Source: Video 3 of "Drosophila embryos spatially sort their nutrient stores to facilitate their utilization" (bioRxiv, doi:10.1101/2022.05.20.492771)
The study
The authors use electron microscopy and fixed and live fluorescence imaging to ask where lipid droplets, yolk vesicles and glycogen granules are in early embryos, in wild type and in mutants.

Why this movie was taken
To follow glycogen granules live. One living embryo, not described as mutant, carries a YFP protein trap in the endogenous Glycogenin gene. Glycogenin is the priming protein at the core of glycogen particles, and the authors use the YFP as a marker for glycogen granules. Single panel, confocal, YFP in greyscale (brighter = more YFP). Scale bar 100 µm. No clock is printed. The legend says a subcortical plane, starting in stage 1-2 and covering 20 min; the main text describes Video S3 as about 40 µm deep, in stages 4 to 5. Methods give 1 frame per 30 s, which for 68 frames would be about 34 min, so depth, stage and total time are unsure.

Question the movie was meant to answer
Do the number, position, size or shape of the YFP-labelled granules in this plane change over time, and if so, how and where?

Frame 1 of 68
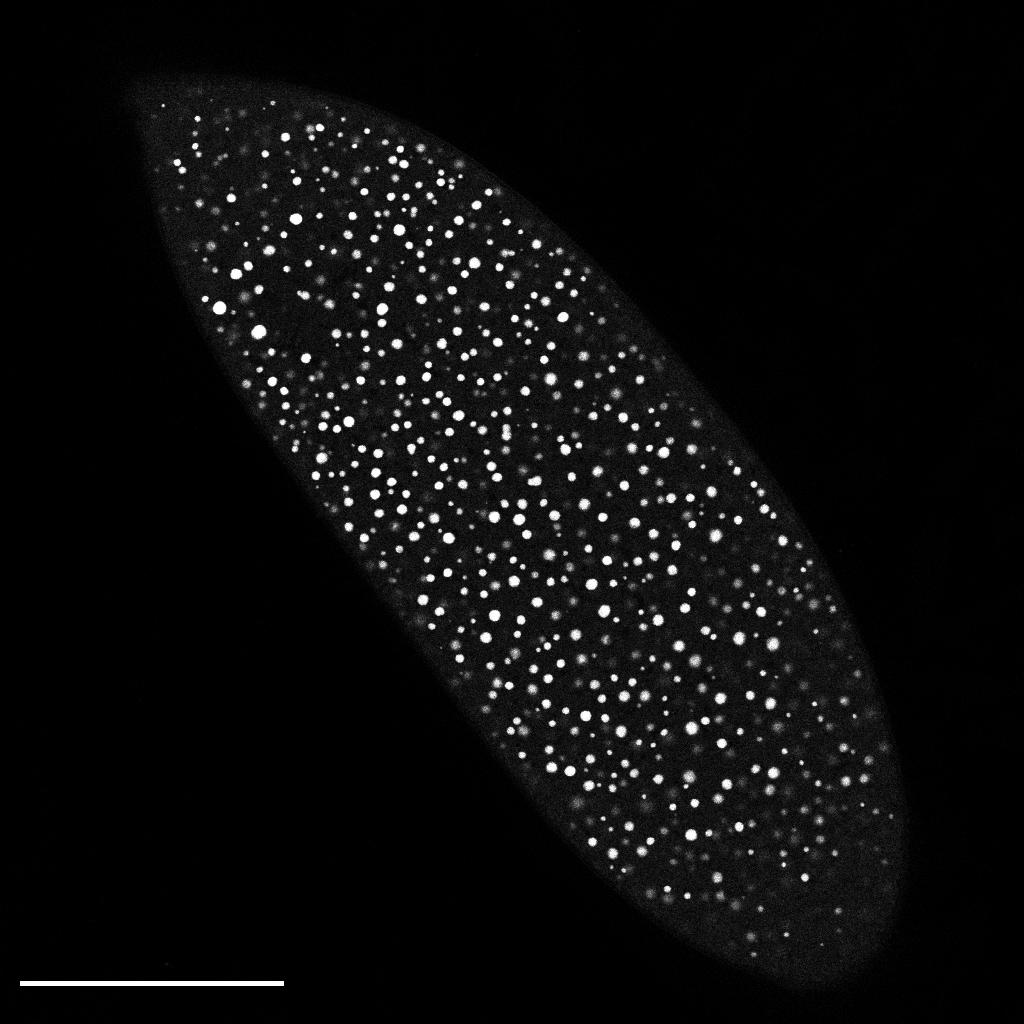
A fly embryo at this age is one large syncytial cell, living on stores its mother loaded into the egg: lipid droplets, protein-rich yolk vesicles and glycogen. In other work, nuclei divide without cytokinesis, spread and rise to the cortex, while cell-cycle-linked contractions and cytoplasmic flows stir the interior and yolk is largely kept central. Glycogenin starts each glycogen chain and stays at the particle's core, so its YFP fusion reports where glycogen is, not how much sugar each granule holds. The experiment asks whether these granules stay put, are carried or sorted, fuse, or are consumed.

At the start, the embryo holds its glycogen as hundreds of separate, round granules, from about a micrometre to roughly 5 µm across. Single glycogen particles are tens of nanometres wide, so each granule must pack in very many. They lie singly through the interior with few touching pairs, and thin out toward the cortex and the blunter pole. The dark gaps probably contain yolk and lipid, unlabelled here. The faint haze may be soluble Glycogenin or autofluorescence. Dim, blurred granules probably lie out of focus, so later appearances or losses could be movement through the plane. No nuclei are discernible to fix the stage.

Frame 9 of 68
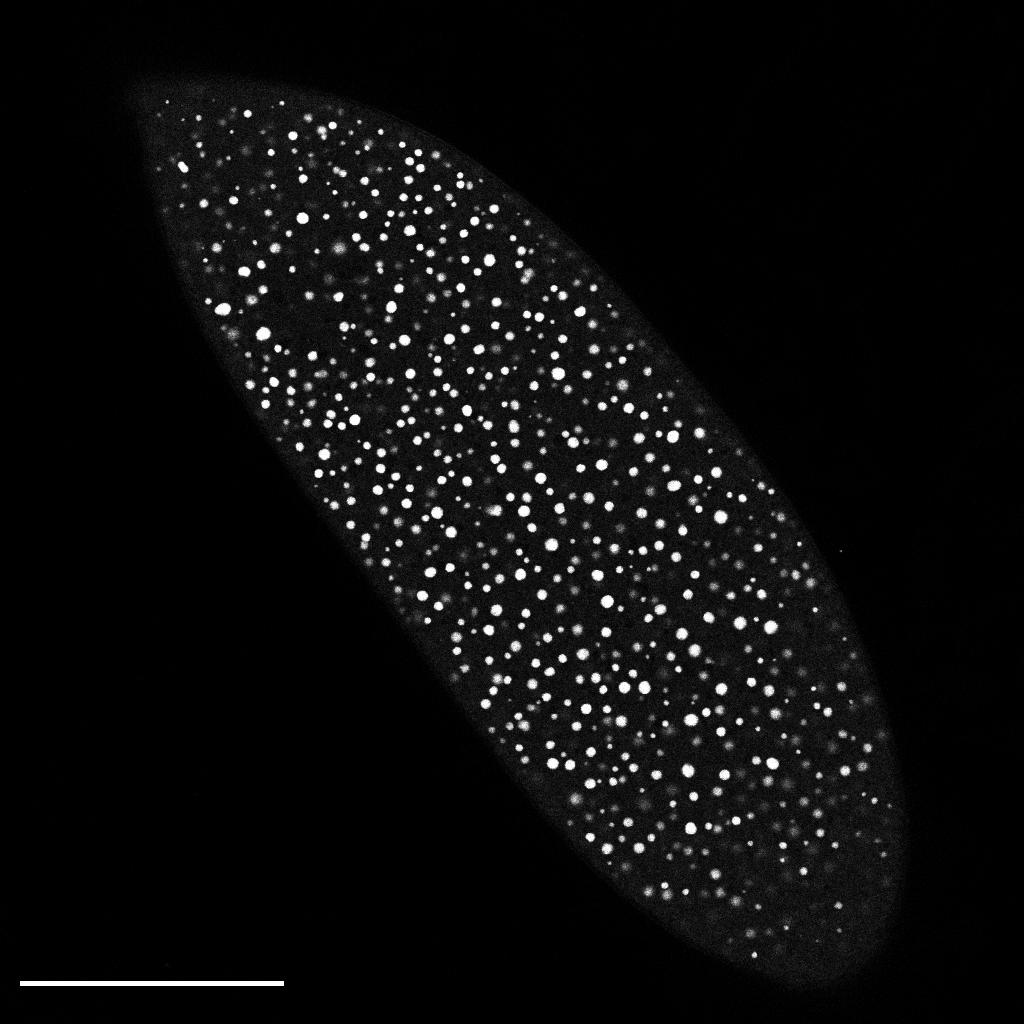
The embryo's interior is flowing, and it carries the glycogen granules along together. Granules on the more convex side move up to about 6-7 µm, those beside the flatter flank only 1-2 µm. The flow heads toward the middle of the convex flank, and granules from both halves converge there: those nearer the pointed pole shift slightly away from it, those in the blunter half move toward the middle. Motion is smooth and one-way, roughly 1.5 µm/min if frames are 30 s apart.

Neighbours mostly keep their spacing, which fits passive transport better than separate motor-driven runs. The unchanged outline and uneven, convergent motion argue against simple stage drift. Actomyosin contraction at the cortex probably drives the flow, as known in early fly embryos, with return flow perhaps outside this plane.

Granule number, size and brightness look broadly unchanged, so there is no sign of glycogen being used up. A few granules now touch or overlap, particularly near the pointed pole, but fusion cannot be told from overlap.

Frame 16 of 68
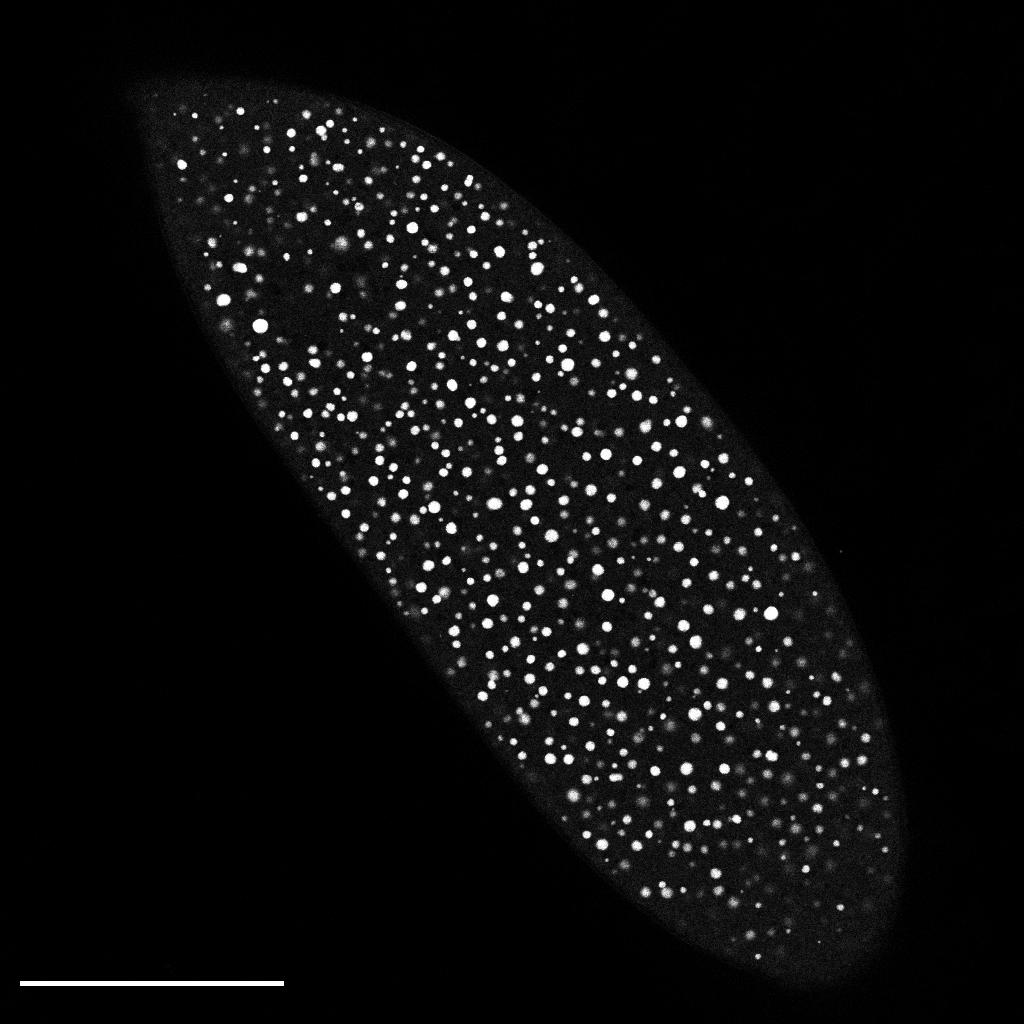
The slow converging flow fades during this interval, and a new drift toward the pointed pole replaces it. Granules under the middle of the convex flank still move outward by about 5 µm, at much the same rate as before, and those in the blunt half run 1.5-4 µm toward the pointed pole. In the pointed half, however, granules almost stop drifting away from the pole over the first four or five frames, then turn and head for it, covering about 1-2.5 µm in the last two frames. Granules beside the flatter flank shift about 2.5-3 µm the same way, most of it in those two frames, while those deep in the blunt end hardly move. The streams have therefore stopped meeting head-on.

Large and small granules travel together, which again suggests bulk cytoplasm carries them. No opposing stream fills the space they leave, so return flow probably passes above or below this plane.

Granule number and size stay broadly the same. An elongated, apparently paired granule near the pointed pole now looks single and round without obvious enlargement, so one partner leaving focus is as likely as fusion.

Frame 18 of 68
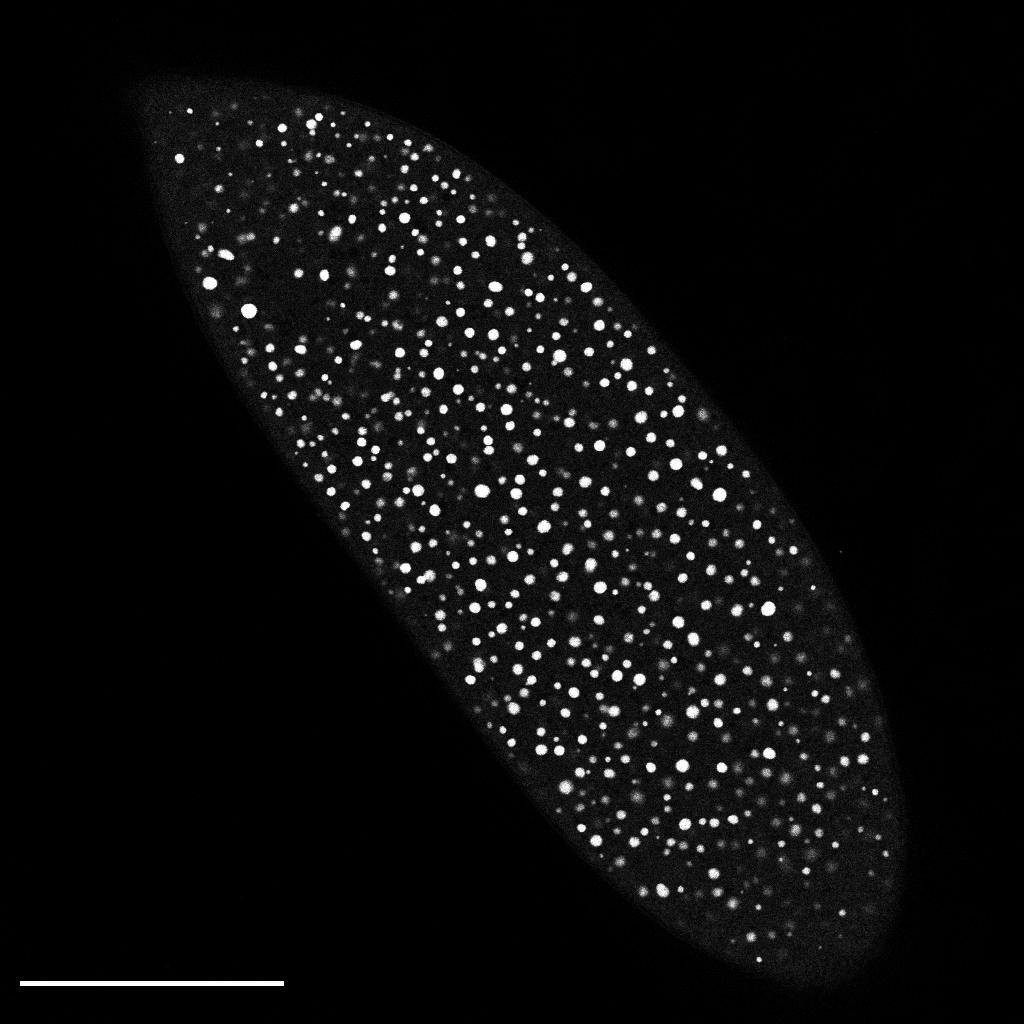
The embryo's interior gathers its new drift into one fast surge toward the pointed pole. Granules in the pointed half, which had turned toward that pole only two or three frames ago, now move with the rest. The flow is strongest along the middle of the flatter flank and the nearby interior, where granules travel about 6-9 µm in two frames, compared with 2.5-3 µm over the previous seven beside that flank. It is still accelerating. Along the convex flank the shift falls from about 5 µm in the pointed half to 2-3 µm farther back, and granules at the blunt tip edge slightly the other way. The outline stays put, so the contents are moving, not the whole embryo.

Such a quick, coordinated build-up suggests a new cortical contraction pulse; in other work these follow nuclear cycles, but neither is visible here.

Granules slow near the pointed tip, while some nearby blur and one sharpens, so cytoplasm probably turns out of this plane. That makes local losses and elongated doublets poor evidence for consumption or fusion.

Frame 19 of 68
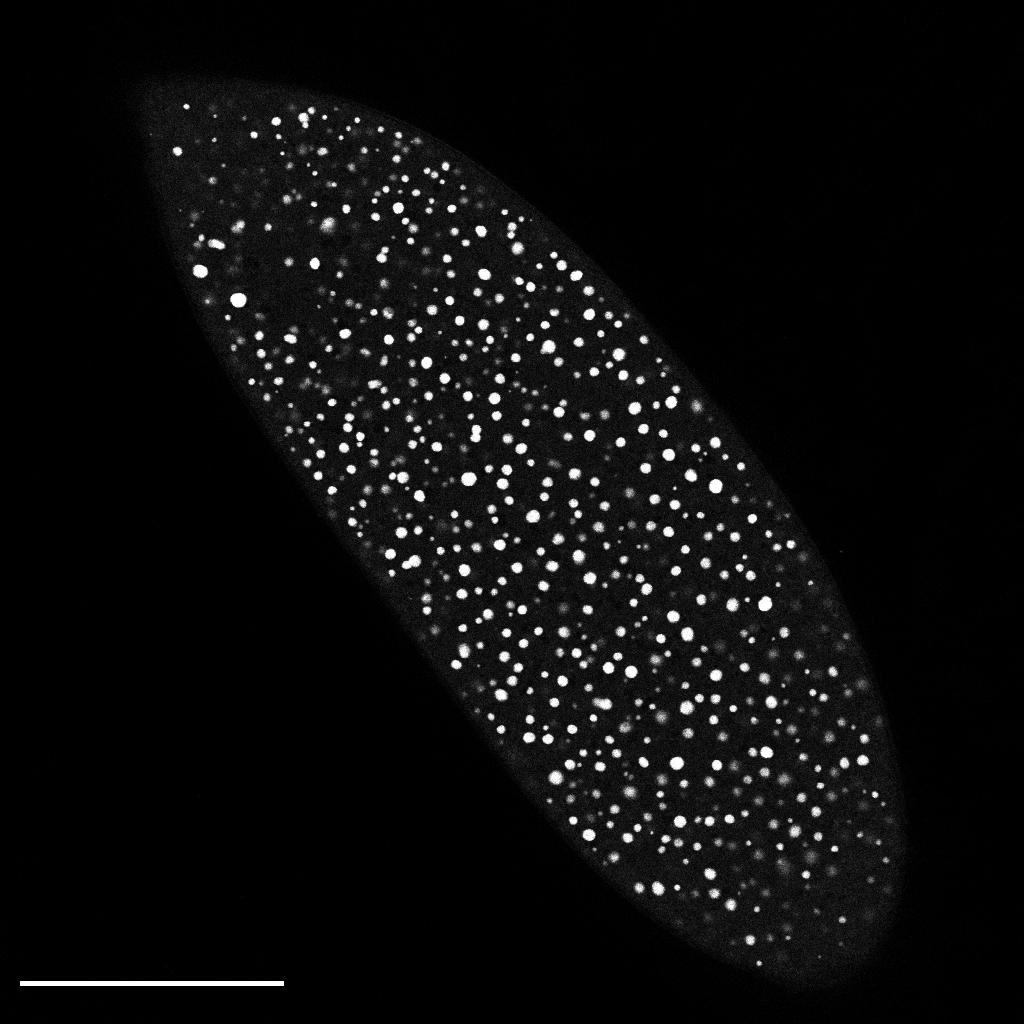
The surge toward the pointed pole is still accelerating. Granules beside the middle of the flatter flank and in the nearby interior travel about 6-8 µm in this single frame, a distance that took the previous two, or roughly 12-16 µm/min if frames are 30 s apart. Along the convex flank the flow now reaches about 5-6 µm in the pointed half and drops to 1-2 µm toward the blunt end, where granules at the very tip still edge the other way.

Granules move only 2-3 µm near the pointed tip, so cytoplasm is piling in there and probably turning up or down, while the diverging blunt end is probably refilled from other depths. Some granules near the pointed end blur further, which fits.

Large and small granules keep pace. Mid-interior, two granules each about 3.7 µm wide that were separate two frames ago now meet at a neck, and a larger and a smaller one do the same beside the flatter flank. Overlap in depth could look like this, so contact is clear but fusion is open. Granule size and number look broadly unchanged.

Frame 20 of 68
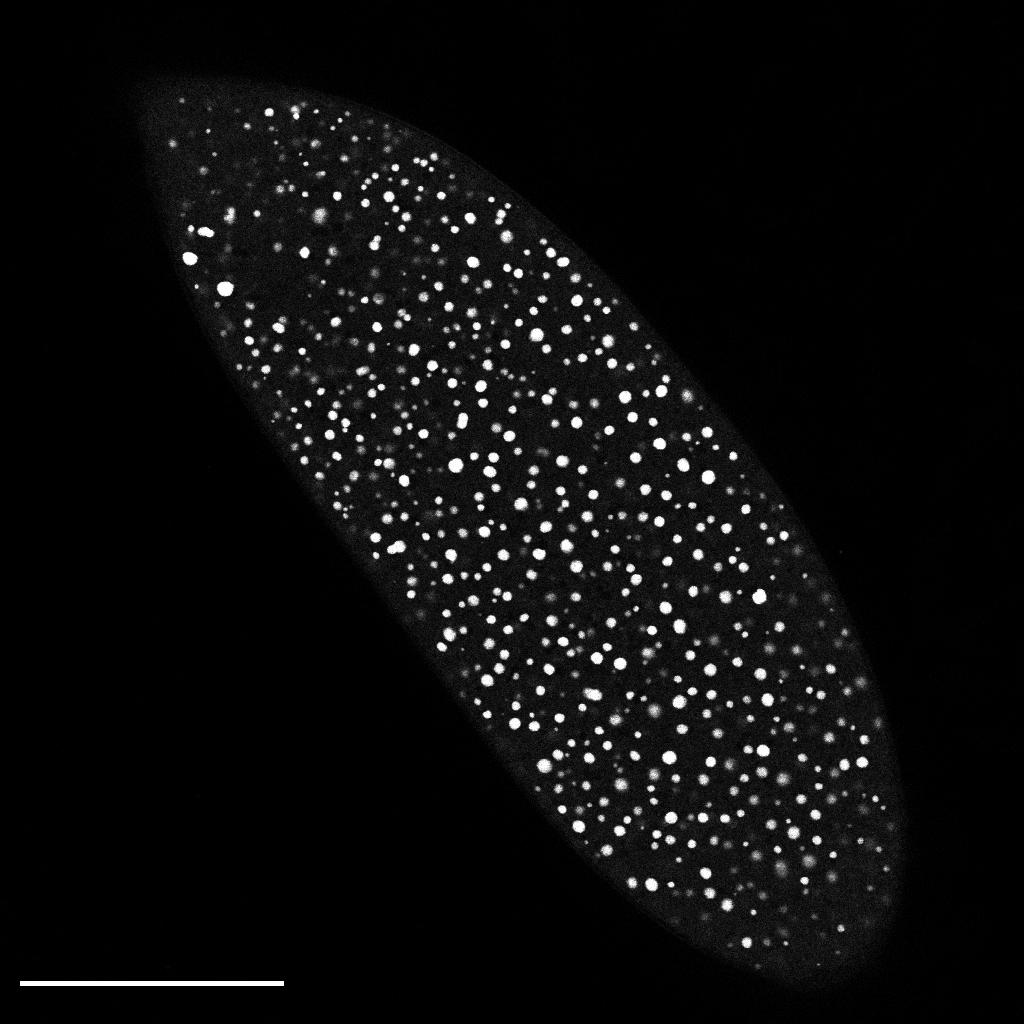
The surge toward the pointed pole is nearing its top speed and is recruiting more of the interior. Granules beside the middle of the flatter flank travel about 8-9 µm in this frame, only slightly more than before (roughly 17 µm/min at 30 s per frame), while those mid-interior hold at about 7 µm. Flow along the convex flank rises to about 6-7 µm in the pointed half, so cytoplasm there is probably being dragged along by viscous coupling.

Granules slow to about 3 µm at the pointed tip, where two bright ones dim sharply as they move, which fits cytoplasm turning out of the plane better than sudden glycogen loss. The blunt tip still barely moves, with slight reverse drift on its convex side.

One touching pair mid-interior now looks like a single elongated body, while another beside the flatter flank stays distinct. The first may be overlap in depth or early fusion; one frame cannot decide. Overall granule sizes and numbers look unchanged.

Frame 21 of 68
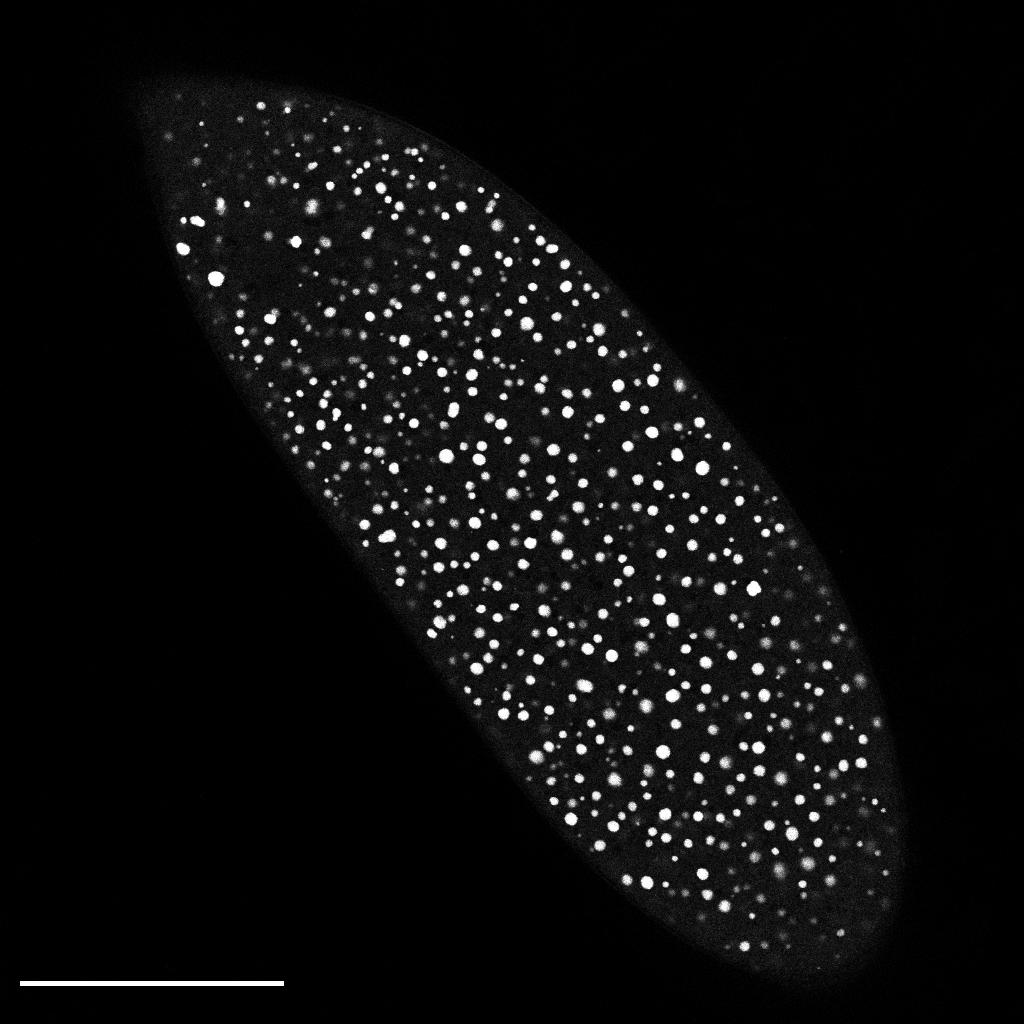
The surge toward the pointed pole has passed its peak and is dying away first where it was strongest. Granules beside the middle of the flatter flank travel about 5-6 µm in this frame, down from 8-9 µm, and those mid-interior about 5.5 µm, down from 7. Along the convex flank of the pointed half they still move about 5-6 µm, so flow across the embryo is evening out. The drive probably acts mainly near the flatter flank and is relaxing, while the opposite side lags. The last interval was therefore probably the maximum.

Granules nearest the pointed tip still move 2-4 µm, and those at the blunt tip drift up to 2 µm the other way, so the contents keep diverging there.

The touching pair beside the flatter flank now looks more like one lumpy body, and the elongated mid-interior one has lost its notch and is shortening toward a rounder shape. Two liquid-like bodies coalescing would do this, though rotation in depth could too. Granule number and size look broadly unchanged.

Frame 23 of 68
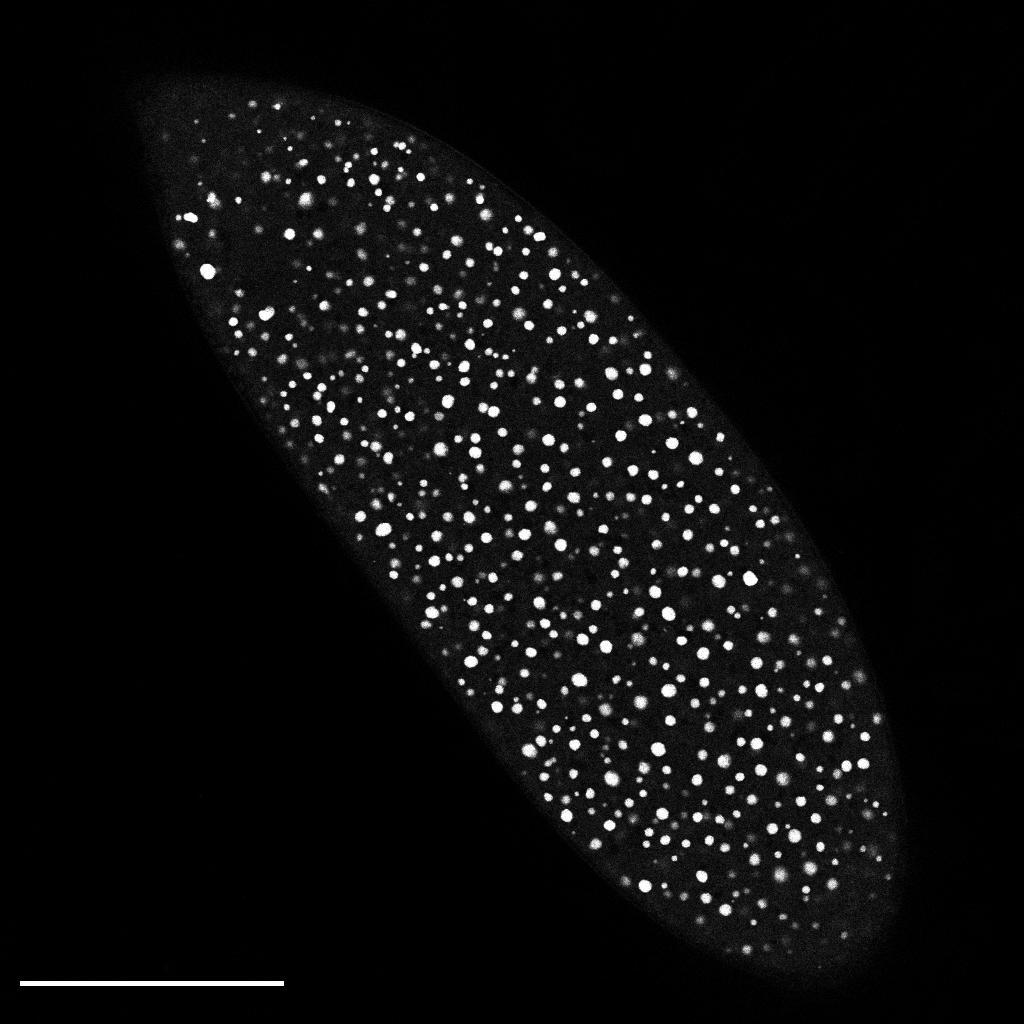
The surge is running down, stopping first where it was strongest. Granules beside the middle of the flatter flank travel about 2.5-3 µm in the first frame and about 1 µm in the second, after 8-9 µm at peak. Midway along the convex flank they slow from about 3 to 1.5 µm per frame, and that flank's pointed half still shifts about 4.5 µm over both frames. Such quick braking fits viscous cytoplasm, which stops soon after its drive, probably cortical contraction, relaxes. The blunt tip still drifts 1-2 µm the other way.

The mid-interior pair has become one nearly round body about 4.9 µm wide, made from two granules of about 3.7 µm. Two merging spheres of that size would give about 4.7 µm, whereas a partner slipping behind the other or out of focus would leave only 3.7 µm, so fusion is now the likelier reading. The lumpy pair beside the flatter flank is smoothing the same way.

Near the pointed pole, a large granule at the flatter flank dims sharply, probably leaving the plane. Countable granules are now about an eighth fewer than just before the surge and large ones commoner, which fusion and exchange between depths could both produce.

